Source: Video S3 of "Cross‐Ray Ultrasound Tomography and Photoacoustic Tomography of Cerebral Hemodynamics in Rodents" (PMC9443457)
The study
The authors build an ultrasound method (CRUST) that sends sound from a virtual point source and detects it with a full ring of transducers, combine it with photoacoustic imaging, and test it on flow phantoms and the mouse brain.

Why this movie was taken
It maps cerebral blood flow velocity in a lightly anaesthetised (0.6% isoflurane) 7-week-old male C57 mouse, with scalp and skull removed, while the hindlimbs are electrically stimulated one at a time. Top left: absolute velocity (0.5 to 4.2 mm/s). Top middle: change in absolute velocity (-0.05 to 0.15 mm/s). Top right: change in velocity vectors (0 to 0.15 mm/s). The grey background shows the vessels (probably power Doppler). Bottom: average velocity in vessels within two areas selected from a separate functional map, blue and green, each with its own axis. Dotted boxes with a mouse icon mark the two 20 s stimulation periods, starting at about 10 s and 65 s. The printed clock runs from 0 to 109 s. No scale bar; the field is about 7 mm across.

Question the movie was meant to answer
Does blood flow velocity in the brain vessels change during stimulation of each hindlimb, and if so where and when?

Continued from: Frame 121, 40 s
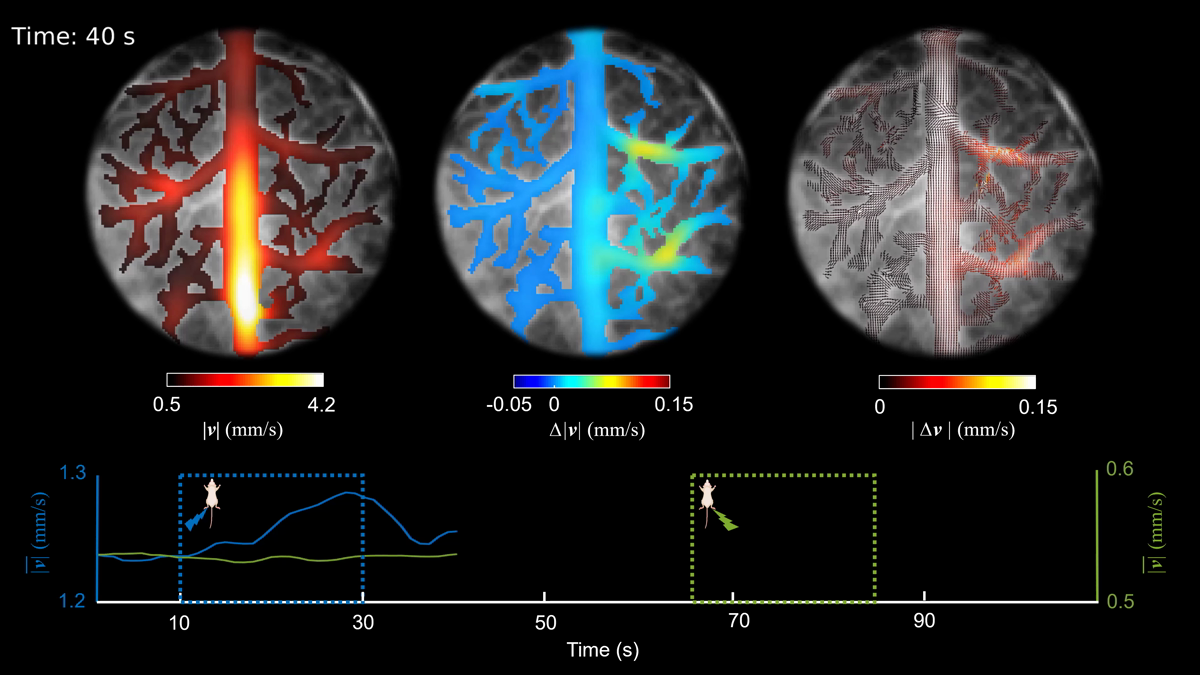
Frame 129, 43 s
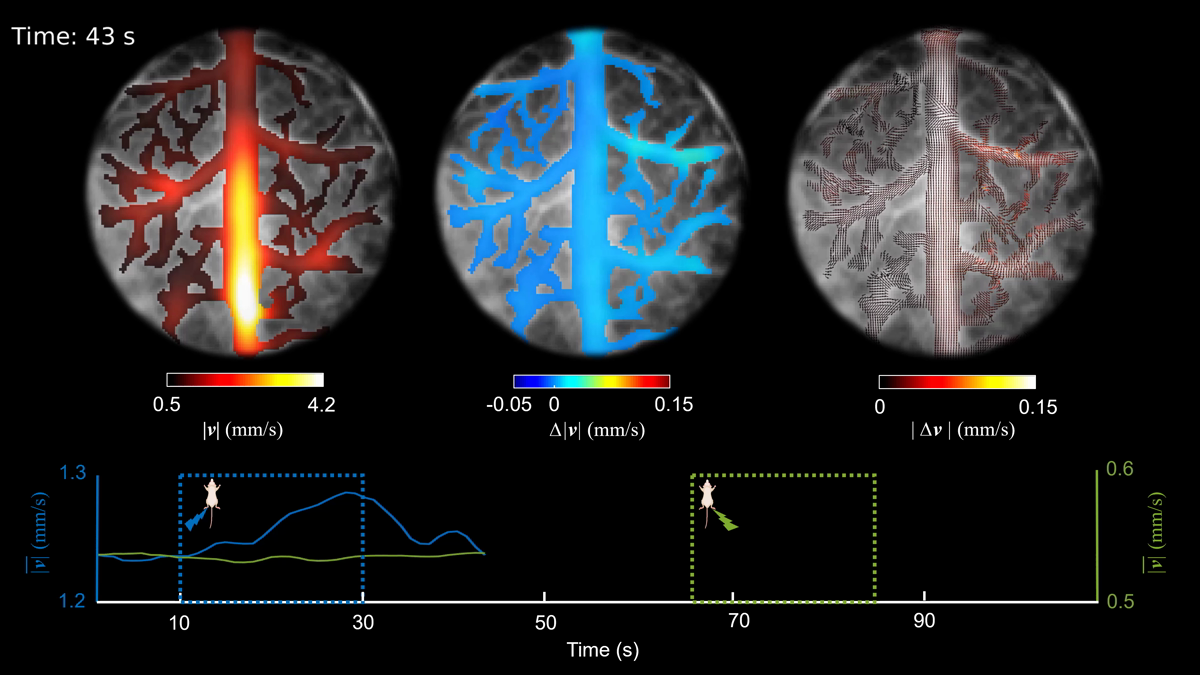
The post-stimulus rebound has collapsed, and the first area's average is back at baseline for the first time since the stimulus. From its 39-40 s crest near 1.256 mm/s it falls to about 1.236, with no sign yet of levelling off. A rise and fall within about seven seconds suits one cycle of vasomotion, with arteriolar muscle relaxing and regaining tone, better than a lingering dilator, which should decay steadily. A brief burst of spontaneous cortical activity remains possible.

The posterior bend now fades at least as fast as the medial anterior vein, both dropping from about 0.065 to 0.01 mm/s, so my 36 s idea that it recovers last because it drains the most activated tissue is weakened. The main remainder, roughly 0.03 mm/s, lies in the lateral anterior vein, where flow drifted before stimulation, so it is probably spontaneous.

The second area edges up to about 0.537 mm/s, within its usual wander. No undershoot is visible, though the fall is continuing.

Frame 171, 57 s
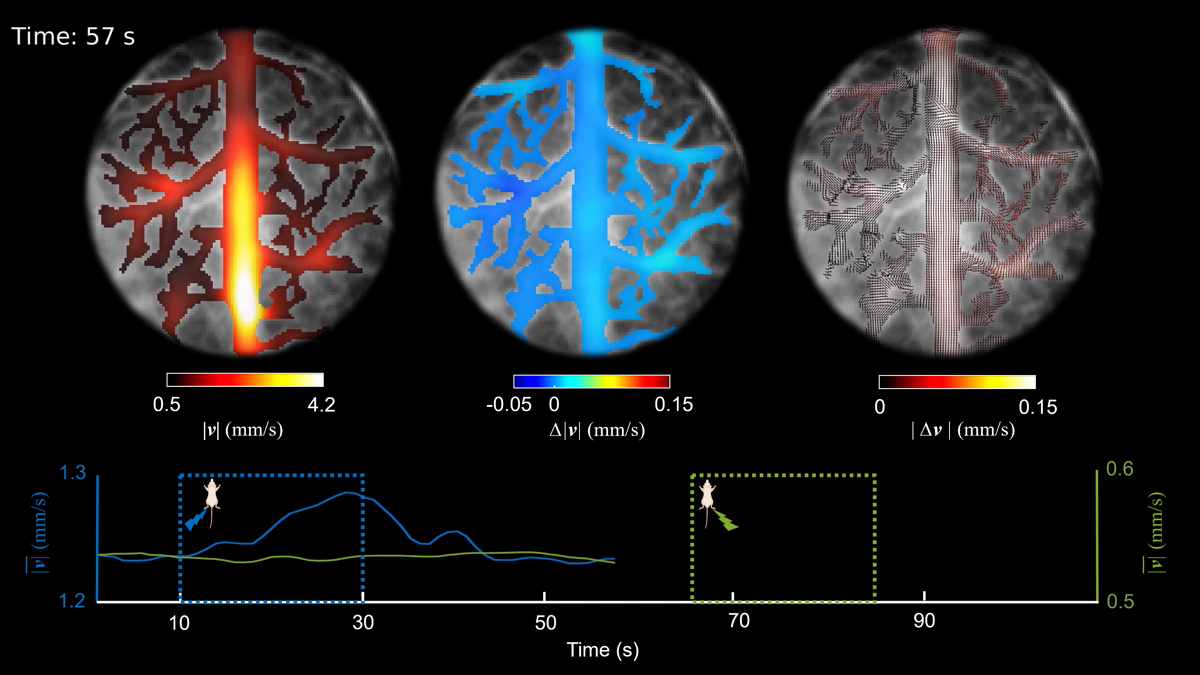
The cortical circulation has settled into rest between stimuli. The first area's average finishes falling by about 45 s, drifts to roughly 1.231 mm/s near 53 s and returns to about 1.235. That dip is only about 0.002 mm/s deeper than the wobble before stimulation, so there is no convincing post-stimulus undershoot. The anterior vein loses its remaining gain, while the posterior tributary regains only about 0.015 mm/s by 57 s.

A rhythm of about 12 s predicted another crest near 52 s, where the trace instead sits at its lowest; this weakens my suggestion of regular 0.1 Hz vasomotion, though an irregular or damped oscillation remains possible.

The opposite hemisphere now drifts on its own. Its main venous junction slows by about 0.01 mm/s, with change vectors disordered there from about 52 s, and the second area's average slips from about 0.538 to 0.530 mm/s. With no stimulus on, arteriolar tone or measurement noise could explain this, so the similar dips during stimulation need no interhemispheric vasoconstriction.

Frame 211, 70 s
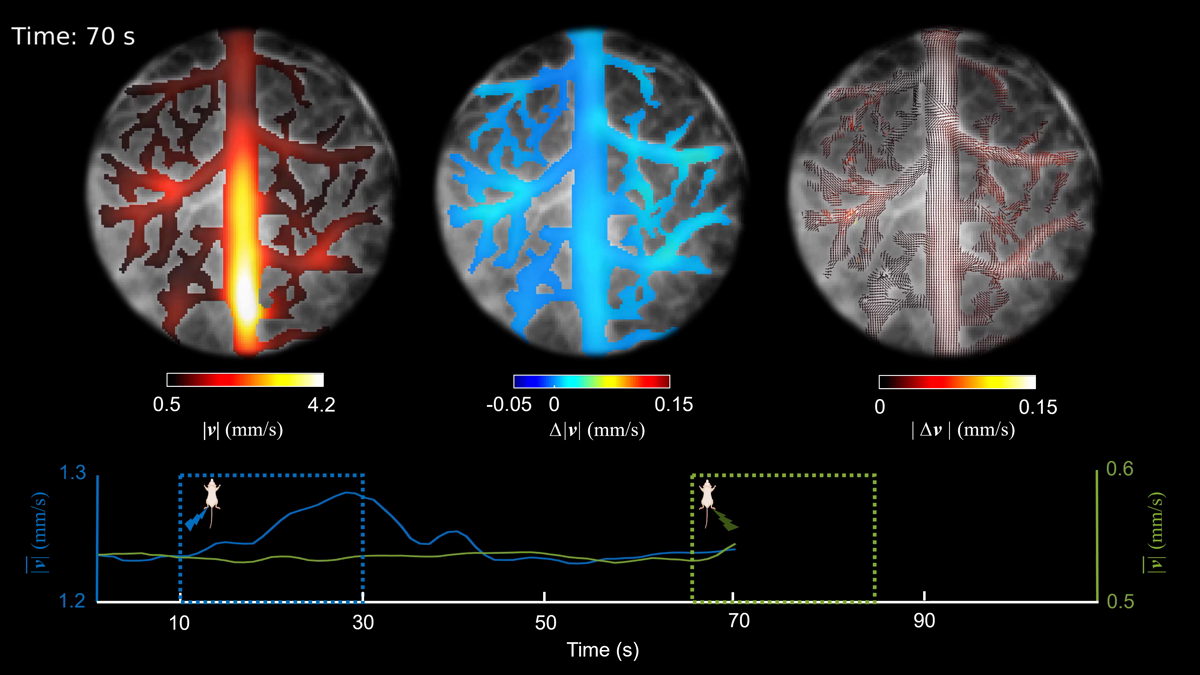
The hemisphere opposite the newly stimulated hindlimb is probably starting its own evoked hyperaemia, about five seconds into the second stimulus. Its main venous junction stays slow, with disordered change vectors, through stimulus onset at about 65 s. By 70 s the junction and its lateral branches have gained roughly 0.02-0.03 mm/s and their vectors line up along the vessels. The second area's average stays near 0.53 mm/s until about 67 s, then climbs to about 0.545, just above its earlier range. Arterioles feeding this cortex have probably begun to relax, though part of the rise is recovery from the preceding dip.

The other hemisphere drifts at the same time: its posterior bend gains about 0.04 mm/s, starting before the stimulus, then eases by 70 s while the lateral anterior vein stays fast. The first area reaches only about 1.241 mm/s. That timing suggests spontaneous tone changes, but a small bilateral component cannot yet be excluded.

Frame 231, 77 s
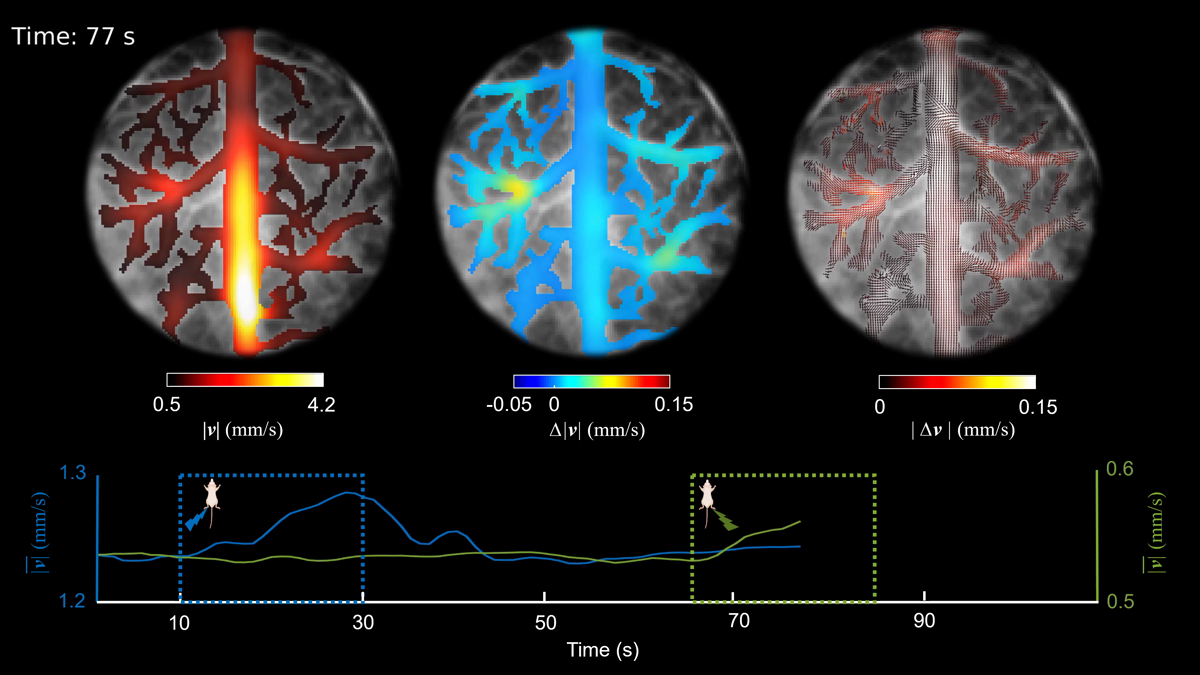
The second hindlimb now drives a clear evoked hyperaemia in its presumed opposite hemisphere, about 12 s into stimulation. The second area's average climbs from about 0.545 to 0.562 mm/s, roughly 5% above baseline and well outside its earlier wander, rising fast until about 72-73 s and then more slowly. Arterioles there have probably relaxed, sending extra blood into the converging veins: the main junction strengthens first and now gains about 0.07 mm/s, with smaller gains in its lateral branches and change vectors aligned along them.

The trunk from this junction to the sinus speeds up little, although it should carry the added outflow. It already flows slower than the junction, so a wider or deeper channel may explain this, or some blood may leave by another route.

The other hemisphere's posterior bend regains about 0.04-0.05 mm/s, yet the first area reaches only about 1.243 mm/s. Drift remains likely, though a weak bilateral response is still possible.

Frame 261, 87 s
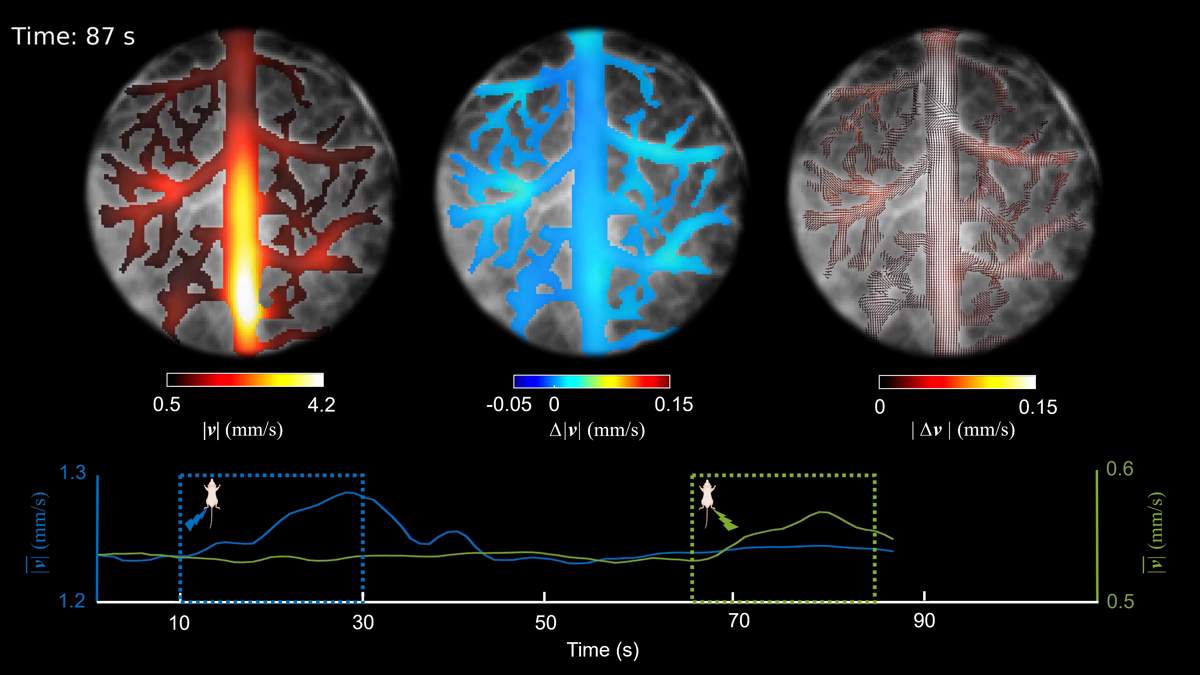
The second evoked hyperaemia peaks and then declines while the hindlimb is still being stimulated. The second area's average rises from about 0.562 to 0.568 mm/s at 79-80 s, roughly 6% above baseline. It loses nearly half that gain before stimulation ends at about 85 s, reaching about 0.548 by 87 s. The main venous junction follows, cresting near 0.08-0.09 mm/s and falling to about 0.02-0.03, while the anterior small branches speed up briefly around 80 s.

Arterioles probably regained tone despite continuing input, since a five-second lead is long for smoothing alone to explain. Neuronal adaptation or the falling phase of vasomotion could do this; the first response kept rising until just before offset, so offset alone does not set the decline.

The opposite posterior bend fades from about 0.05 to 0.02 mm/s from around 80 s, alongside the junction. That keeps a weak bilateral or shared influence possible, though the first area changes by under 0.5%.

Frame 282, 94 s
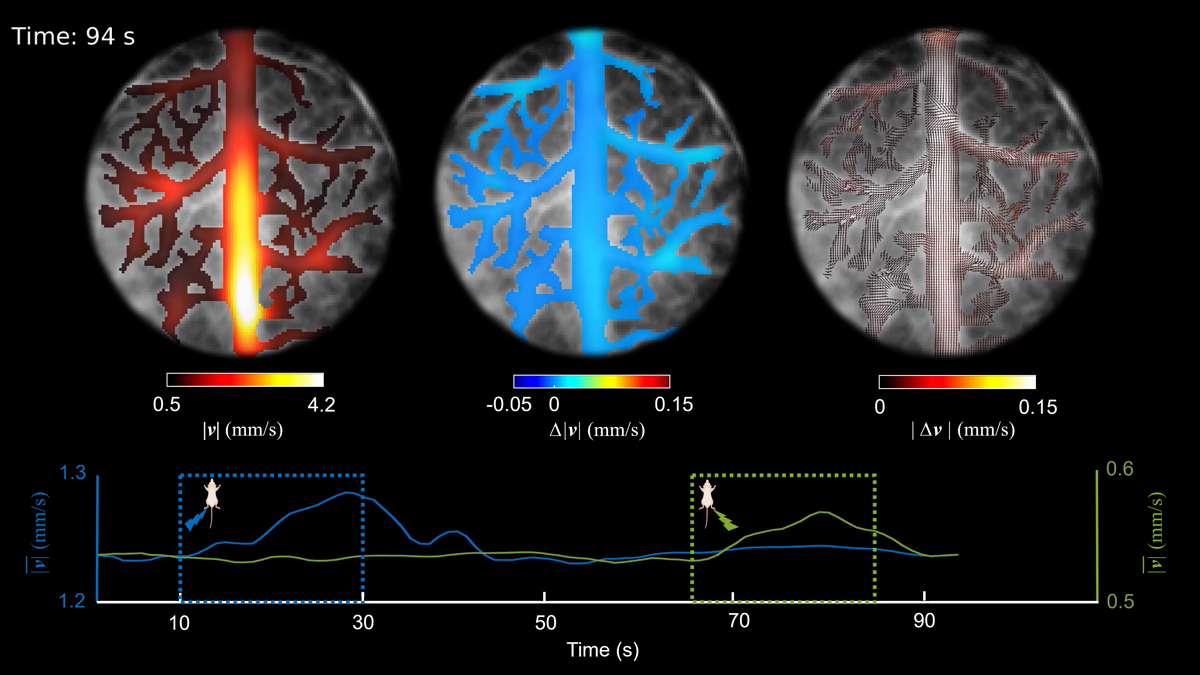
The second evoked hyperaemia is over: within about six seconds of stimulus end, the second area's average falls from about 0.546 to 0.535 mm/s, then stays near 0.535-0.537 from roughly 91 s. The main junction loses its remaining gain by about 90 s, and its change vectors drop to near zero and become disordered, as they were before this stimulus. Arterioles feeding this cortex have probably regained resting tone, so the veins again receive only baseline outflow.

No undershoot or rebound has appeared. The first response was re-accelerating by about 8 s after offset and crested again about 12 s after its peak; this one is nearly flat at both equivalent times. That favours a spontaneous event for the first rebound over a fixed part of the response.

In the other hemisphere, the posterior tributary and lateral anterior vein keep a faint gain of about 0.01 mm/s while the junction empties of signal. This mismatch fits local drift slightly better than the shared influence I left open at 87 s, but so small a remainder decides little.

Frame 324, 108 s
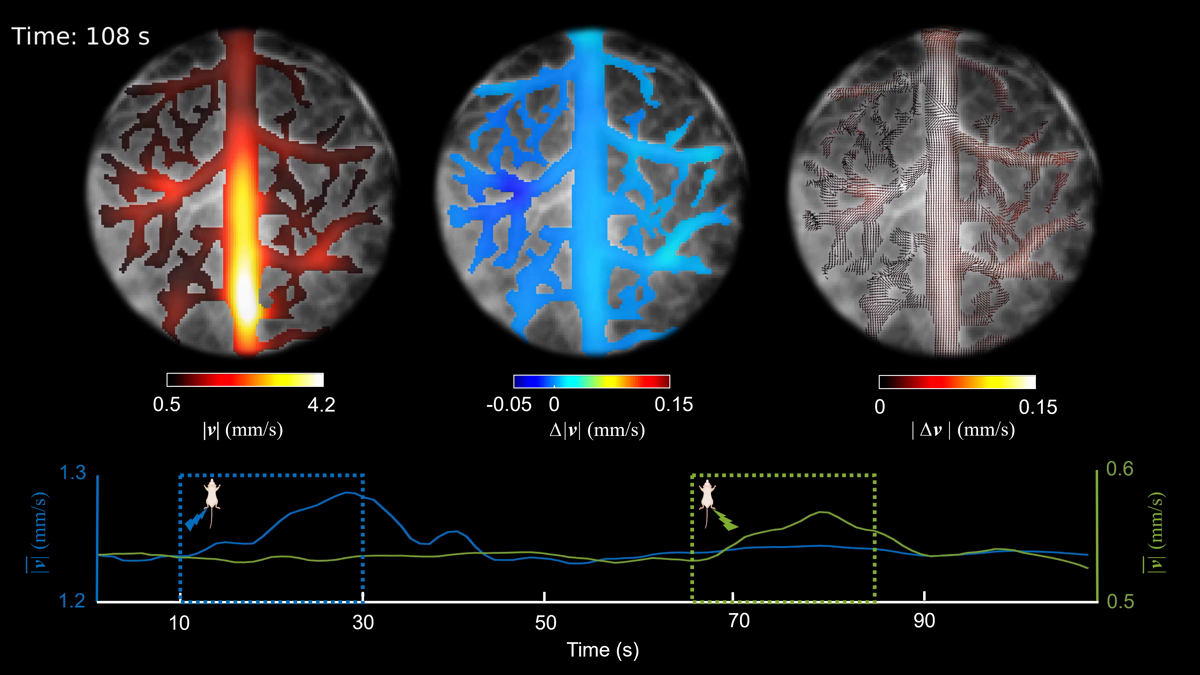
The second hemisphere's circulation slows slightly below baseline long after its evoked response has ended. The second area's average rises slightly from about 0.535 to 0.541 mm/s by 98-99 s, then falls ever faster to about 0.526, its lowest value in the movie. The main venous junction slows by about 0.02 mm/s, about twice its unstimulated dip near 57 s. Its change vectors are disordered at about 105 s but converge into an ordered pattern by 108 s, which favours real slowing over noise.

A delayed undershoot is possible, but the fall starts some 14 s after offset, follows a small rise, and resembles the unstimulated dip near 57 s. Spontaneous tightening of arteriolar tone is therefore more likely. Across the midline the posterior bend gains about 0.03 mm/s around 98-100 s and the lateral anterior vein a similar amount around 103-105 s, both fading by 108 s, and the first area stays near 1.24, so a systemic pressure fall is unlikely.

Overall, each hindlimb drove a mainly one-sided speed-up that outgrew this drift, though each was tested only once.

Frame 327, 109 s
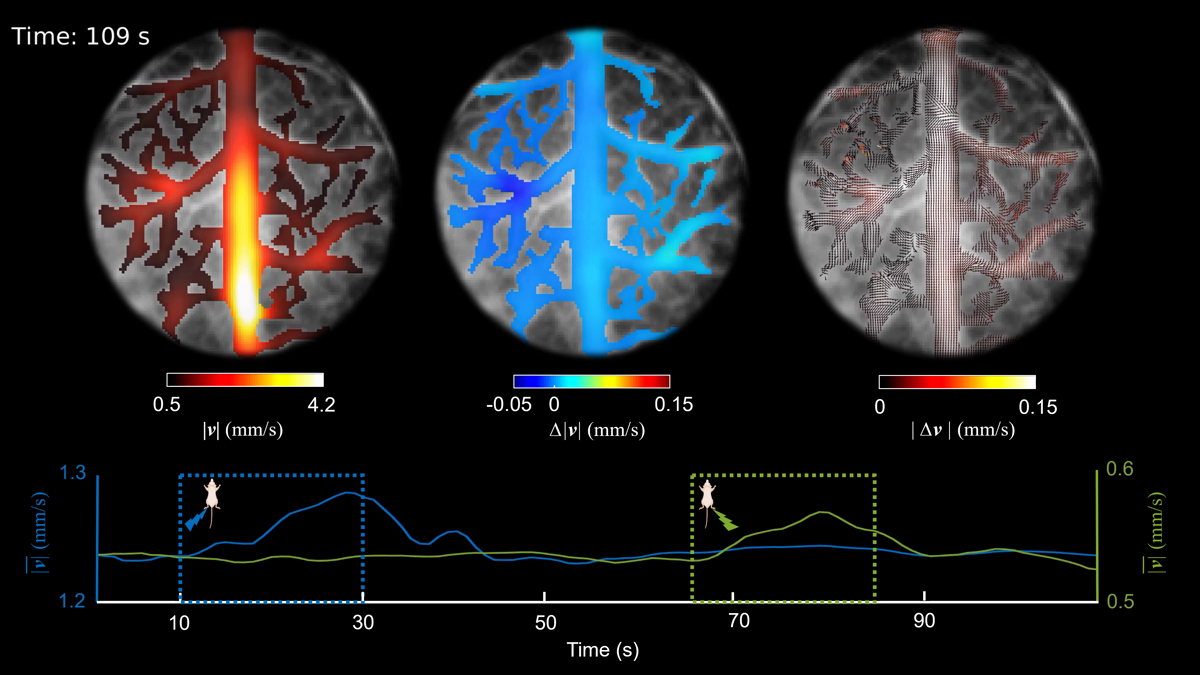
The resting circulation barely changes in this last second, so the movie ends with blood in the second hemisphere's veins still moving slightly slower than at baseline. Its main venous junction stays about 0.02 mm/s slow with its change vectors still ordered, and the second area's average ends near 0.525 mm/s, with no turn upward. Whether arteriolar tone would have relaxed again, as spontaneous vasomotion predicts, is therefore unknown.

A few fine vessels anterior to the junction show isolated larger change vectors, but their neighbours do not share them and velocity there is unchanged, so this is probably noise, not new flow. The maps refresh about once a second, so this interval holds only one new estimate. If the data were smoothed over time, the end of the recording is also where estimates are weakest, so the "ever faster" final fall I described at 108 s deserves less weight.

This late drift, about 0.015 mm/s from its small crest, is less than half the second evoked rise, which supports a real response but shows why repeats are needed.

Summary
Hindlimb input should excite the opposite somatosensory cortex, whose active neurons and their neighbours relax arterioles. The large veins draining that tissue then carry the extra blood as faster flow. The movie shows only the flow; neurons and arteriolar tone are inferred.

At rest, vessels drifted slightly, including a build-up of about 0.01 mm/s in one hemisphere before stimulation. During the first stimulus (10-30 s), that hemisphere's posterior tributary, anterior vein and linking vessels accelerated, and the response strengthened and spread until about 28 s. The first area's average rose from about 1.235 to 1.287 mm/s and fell mostly after offset. It rebounded to 1.256 mm/s at 39-40 s and returned to baseline by about 43-45 s. The second stimulus (65-85 s) accelerated the other hemisphere's venous junction. Its area rose from about 0.53 to 0.569 mm/s by 79 s, declined before offset and settled near 0.535 mm/s by 91 s. It then slowed to about 0.525 mm/s by 109 s, probably through spontaneous drift.

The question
Yes: velocity rose during each stimulus, mainly in one hemisphere, and the side switched with the limb. The gain was about 4% in the first area, centred on two tributaries and the vessels linking them (21-30 s), and about 6% in the second, centred on the venous junction (70-82 s). The sinus gained up to about 0.06 mm/s beside the mouth of the active posterior tributary, only about 2% of its own flow speed, and little elsewhere. The response is contralateral if the maps share the mouse icon's orientation.

The movie answers partly: the side switch and timing are clear, seen at 21 and 77 s against 0 s, with the traces complete at 109 s. Each limb was stimulated once here and the areas were preselected. The study's companion recording through intact scalp and skull, with what looks like the same vessel pattern, shows the same side switch. Spontaneous changes at 40, 57 and 109 s still limit confidence in onset, exact extent and small bilateral effects.

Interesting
First, the two large activated veins re-accelerated near 40 s, with no stimulus on, while the small linking vessels barely joined. No equivalent rebound followed the second response or appears near 40 s in the companion recording. A spontaneous event, such as vasomotion or a burst of neural activity, is more likely than a fixed part of the response; confidence is moderate. Repeated trials with simultaneous electrical recording and arteriolar imaging would separate these.

Second, the second response peaked about six seconds before stimulus end, while the first kept rising almost to offset. In the companion recording both responses declined before offset, the first losing more than half its gain, so early decline is not special to one limb and the sustained first response is the odd one. Neuronal adaptation or falling vasomotion could explain the decline; confidence in the cause is low. Alternating limb order, with neural recordings and sham stimuli, would test it.

Third, the trunk from the active junction to the sinus gained only about 0.01 mm/s or less, against 0.06-0.08 at the junction at 77 s, although it should receive the added blood; the posterior tributary, by contrast, passed its gain into the sinus. The companion recording shows the same weak trunk. A wider or deeper channel, or another outflow route, is possible; confidence is low, since partial sampling of the vessel could hide a gain. Measuring diameter and red-cell flux in each branch by two-photon microscopy would show whether flow balances.

